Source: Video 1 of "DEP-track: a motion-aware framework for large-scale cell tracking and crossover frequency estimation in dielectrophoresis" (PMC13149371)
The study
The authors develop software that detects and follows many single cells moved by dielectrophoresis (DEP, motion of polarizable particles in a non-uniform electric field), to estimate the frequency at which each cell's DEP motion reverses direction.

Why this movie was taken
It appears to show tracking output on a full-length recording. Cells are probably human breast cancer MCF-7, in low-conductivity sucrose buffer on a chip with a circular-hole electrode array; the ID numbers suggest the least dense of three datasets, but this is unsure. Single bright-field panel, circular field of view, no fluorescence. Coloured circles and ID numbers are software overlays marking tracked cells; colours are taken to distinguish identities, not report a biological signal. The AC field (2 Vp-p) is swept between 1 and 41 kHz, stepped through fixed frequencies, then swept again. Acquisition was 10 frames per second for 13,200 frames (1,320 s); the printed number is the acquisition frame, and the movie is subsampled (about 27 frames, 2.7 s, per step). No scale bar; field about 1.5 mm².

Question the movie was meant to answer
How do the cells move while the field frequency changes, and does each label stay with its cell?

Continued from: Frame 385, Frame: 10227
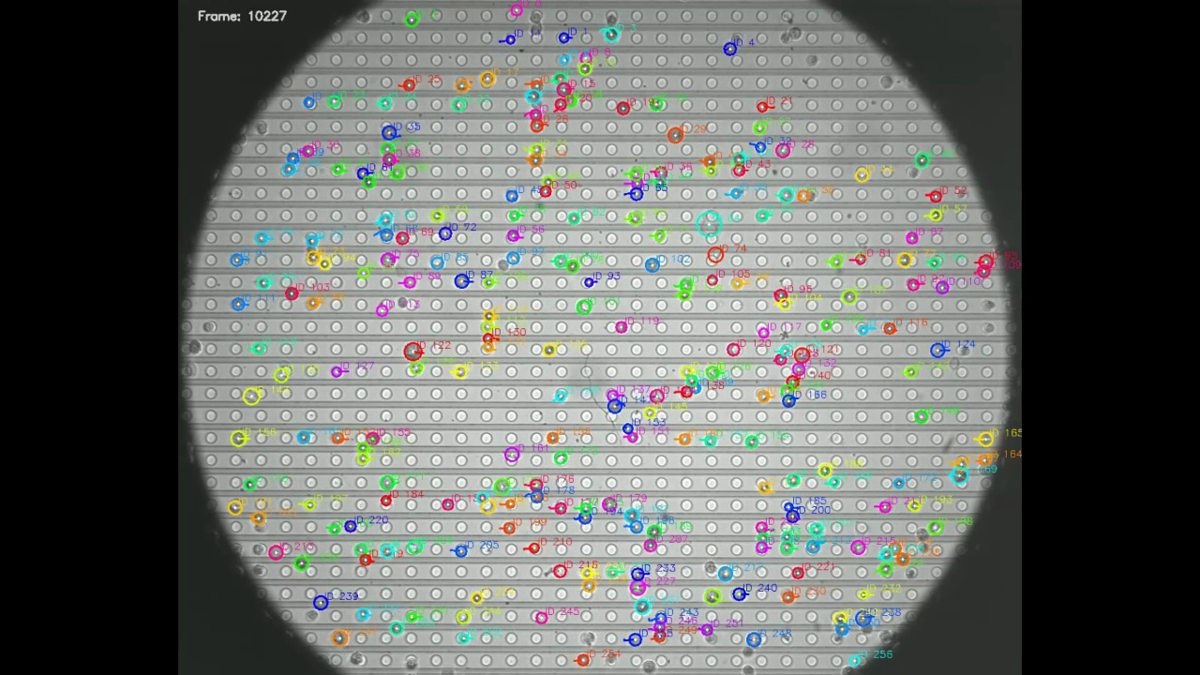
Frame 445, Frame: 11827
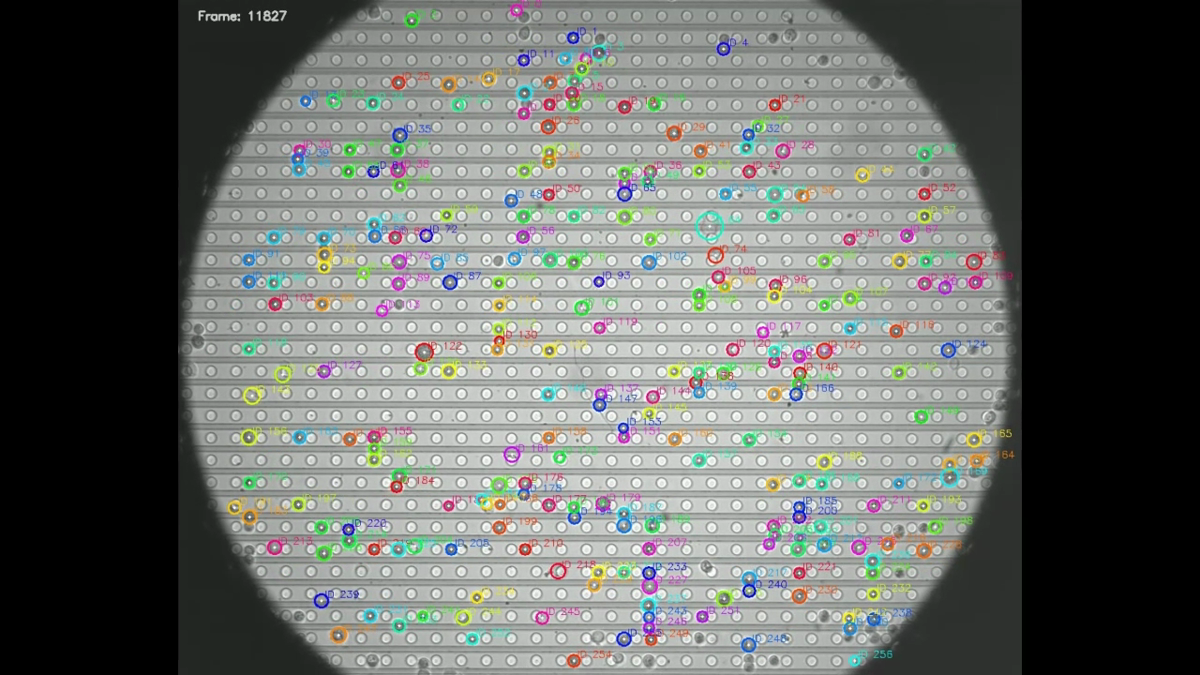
The cells leave the holes for midway sites once more, pause and are recaptured, but this time the expected snap back does not appear. In the first phase most move by Frame 10494, ID 75 and ID 89 converging on one column from opposite sides. After about Frame 10654 motion stops for 59 s, as in each cycle. Just after Frame 11240 the trap returns: ID 94 joins the stack below its neighbour, ID 39 begins to line up with ID 30, and ID 127 completes a slow creep.

The 130 s rhythm predicts a reversal near Frame 11507, yet cells still sit tightly midway at Frame 11560 and hardly change by Frame 11827. The repeating steps have probably ended. The cells remain centred on midpoints and rows rather than loosening as in the pauses, and ID 72 still creeps toward ID 69, so the field is probably on and holding them by negative DEP. The long hold after a recapture resembles the start of the recording, between Frames 867 and 1430.

ID 121 settles one column away from ID 132, ID 140 and ID 166, confirming that stack was reversible. ID 48 again lingers; ID 161 and ID 218 stay fixed.

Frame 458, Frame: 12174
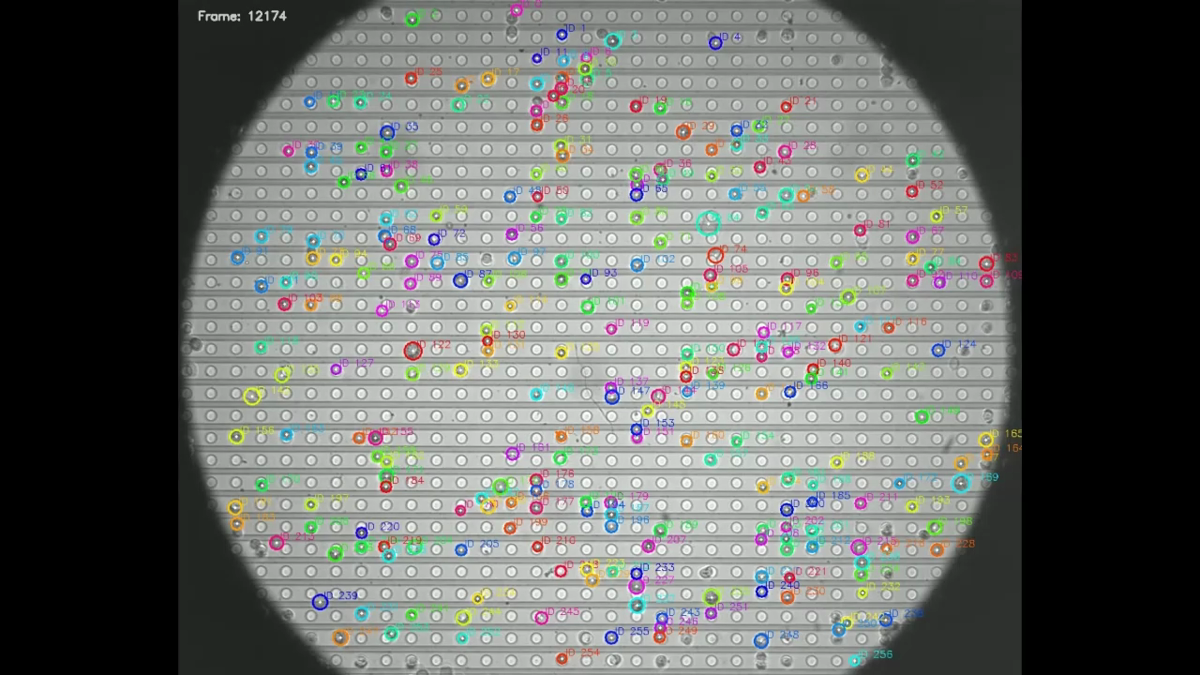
Most cells reverse their DEP response after all, but about 40 s later than the 130 s rhythm predicted and more gradually. Little changes until about Frame 11854. Some 40% of labels are at holes by Frame 11934 and about two thirds by Frame 11987, instead of snapping within 2.7–5 s. ID 185 and ID 200 leave one midway column for holes on opposite sides, as do ID 30 and ID 39, so the field is on and flow is not the driver. The slow, staggered crossing resembles the first one, near Frame 1550. The frequency has therefore probably climbed steadily through the cells' crossovers, so that force grows from near zero and each membrane begins to pass current at a slightly different moment.

Stragglers such as ID 221 finish over the next 19 s, while early arrivals do not visibly release. ID 72, usually a creeper, nears a hole as ID 69 takes another. ID 75 and ID 89, which parted before, now move the same way, so direction is not an intrinsic cell property; it probably depends on small offsets or neighbours. ID 161 and ID 218 stay essentially fixed.

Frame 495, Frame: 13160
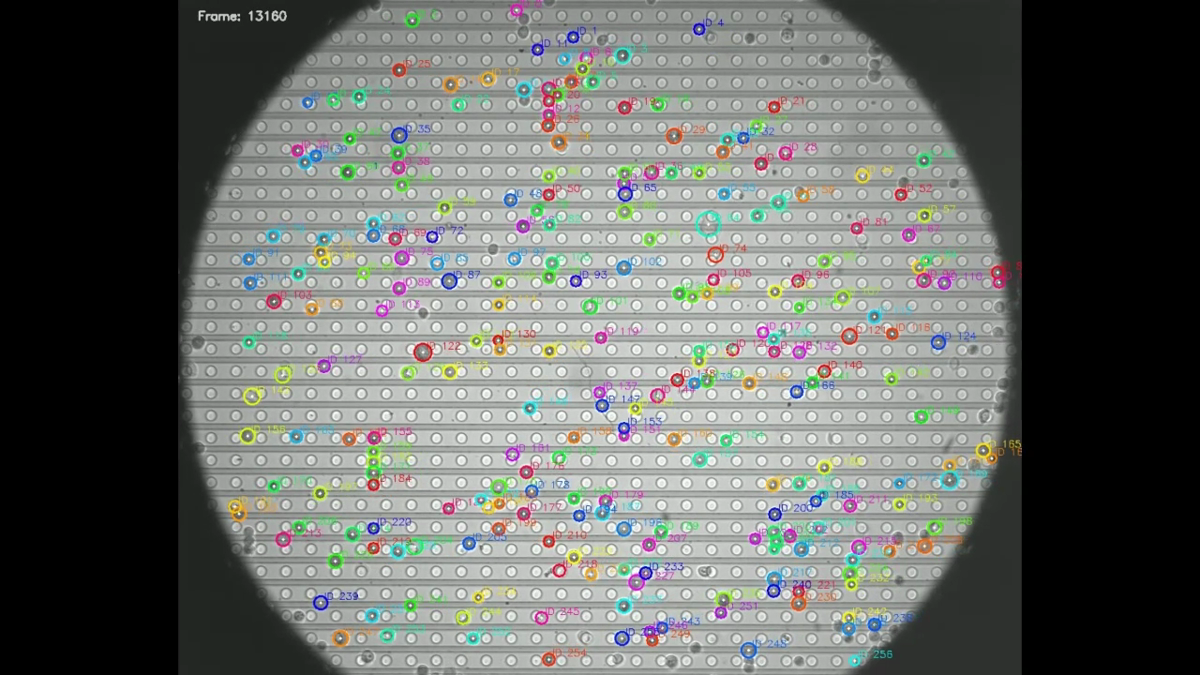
The cells stay trapped at the holes for a long time, then leave for midway sites again. Most arrive by about Frame 12040 and hardly move until about Frame 12893, roughly 85 s, compared with 13–16 s in the stepped cycles. The first stay at the holes, from about Frame 1613 to 2493, lasted almost as long (88 s). The holes can therefore be lasting traps, and the whole sequence of long midway hold, gradual crossing and long hole hold repeats the opening, as expected if the same slow frequency sweep is run again.

Release continues to Frame 13160. ID 25 and ID 35 move opposite ways to nearly the same column, so local gradients still act and the field is on. Cells start unevenly: ID 121 finishes by Frame 13000, ID 140 is then halfway, and ID 200 moves mainly afterwards. This staggered onset fits a frequency passing gradually back through different cells' reversal points. ID 185, once stacked with ID 200, lags nearby, while ID 155, ID 159 and ID 162 line up straight.

After about 22 minutes most cells still reverse, so their polarization response persists, though this does not prove viability. ID 48 and ID 72 barely move along their rows; ID 161 and ID 218 stay fixed.

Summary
The suspended cells, probably MCF-7, act as polarizable bodies. At low frequency the membrane shields the conductive cytoplasm; at higher frequency its capacitance passes current, so the force relative to the buffer reverses. Other human cells in very ion-poor medium show negative DEP at 1 kHz and crossovers of tens of kHz [PMC3988152]. Midway sites are therefore probably weak-field traps and holes strong-field ones, but the movie has no frequency readout.

- Opening: cells lie still for about 79 s, tighten at midway sites, cross gradually to the holes (143–161 s), stay 88 s and leave from 249 s.
- Middle: six cycles of about 130 s, with snaps near 374, 502, 633, 761, 893 and 1022 s. In each, cells tighten midway, snap to holes within about 3–5 s, stay about 13 s, then disperse over about 27 s and stop. The pause before each recapture lasts about 59 s; the field is probably off.
- End: tightening at 1124 s, gradual crossing (1183–1204 s), 85 s at the holes and release from 1289 s repeat the opening.

This pattern fits a slow sweep, a block of fixed-frequency steps and a second sweep. About 85% of labels shifted in the first crossing and 67% in the last, partly because some labels were lost.

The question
The movie answers this partly. Cells shuttle reversibly, and in every crossing similar numbers move each way or neighbours part (Frames 3747, 5027, 10227), so local field gradients, not flow, drive them. It cannot link movement to particular frequencies.

Most labels I could follow stayed with their cells through reversals and stacking. Exceptions matter. The labels of ID 113 and ID 256 (by Frame 3800) and ID 58 (Frame 10227) stayed behind when their cells turned grey, and ID 217's ring temporarily merged two bodies (Frame 5347). About 17 labels never left their sites; several, including ID 161, ID 218, ID 117 and ID 245, enclose no clear cell body and are probably false detections, while ID 149 and ID 172 look like stuck cells. ID 124 was stuck until about Frame 7827, then responded. Crowding and 2.7 s sampling leave identity swaps possible.

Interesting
1. Some cells lose their bright centre on entering a hole (ID 113, ID 256, ID 58). Sudden membrane leakage at strong field is plausible; low to moderate confidence, since focus could change too. It would bias tracking toward surviving cells. Test with a membrane-impermeant dye during the snap and at lower voltage.

2. Response delay and direction are not fixed cell traits. ID 75 and ID 89 swap directions between Frames 5027 and 6334 and move together near Frame 11934; ID 61 lagged early but was prompt at Frame 6334. A midway site is probably an unstable balance point once the force reverses, so starting offsets and neighbours matter as well as membrane capacitance; fairly sure for these cells. Test with repeated sweeps of isolated cells from controlled starting positions.

3. Cells form straight stacks under an active trap that tilt or break up on release (ID 121–140, ID 185–200; Frames 8014, 10227). Induced-dipole attraction plus trapping probably outweighs adhesion; moderately sure. Neighbours could then bias measured crossovers. Test at lower density.

4. Each slow run contains two reversals, so one crossover passed once cannot explain it. The frequency may return, or another force may act: AC electroosmosis typically dominates below about 10 kHz in ion-poor media [PMC3988152]. A guess; test by recording the frequency with each frame and adding tracer beads to show flow.

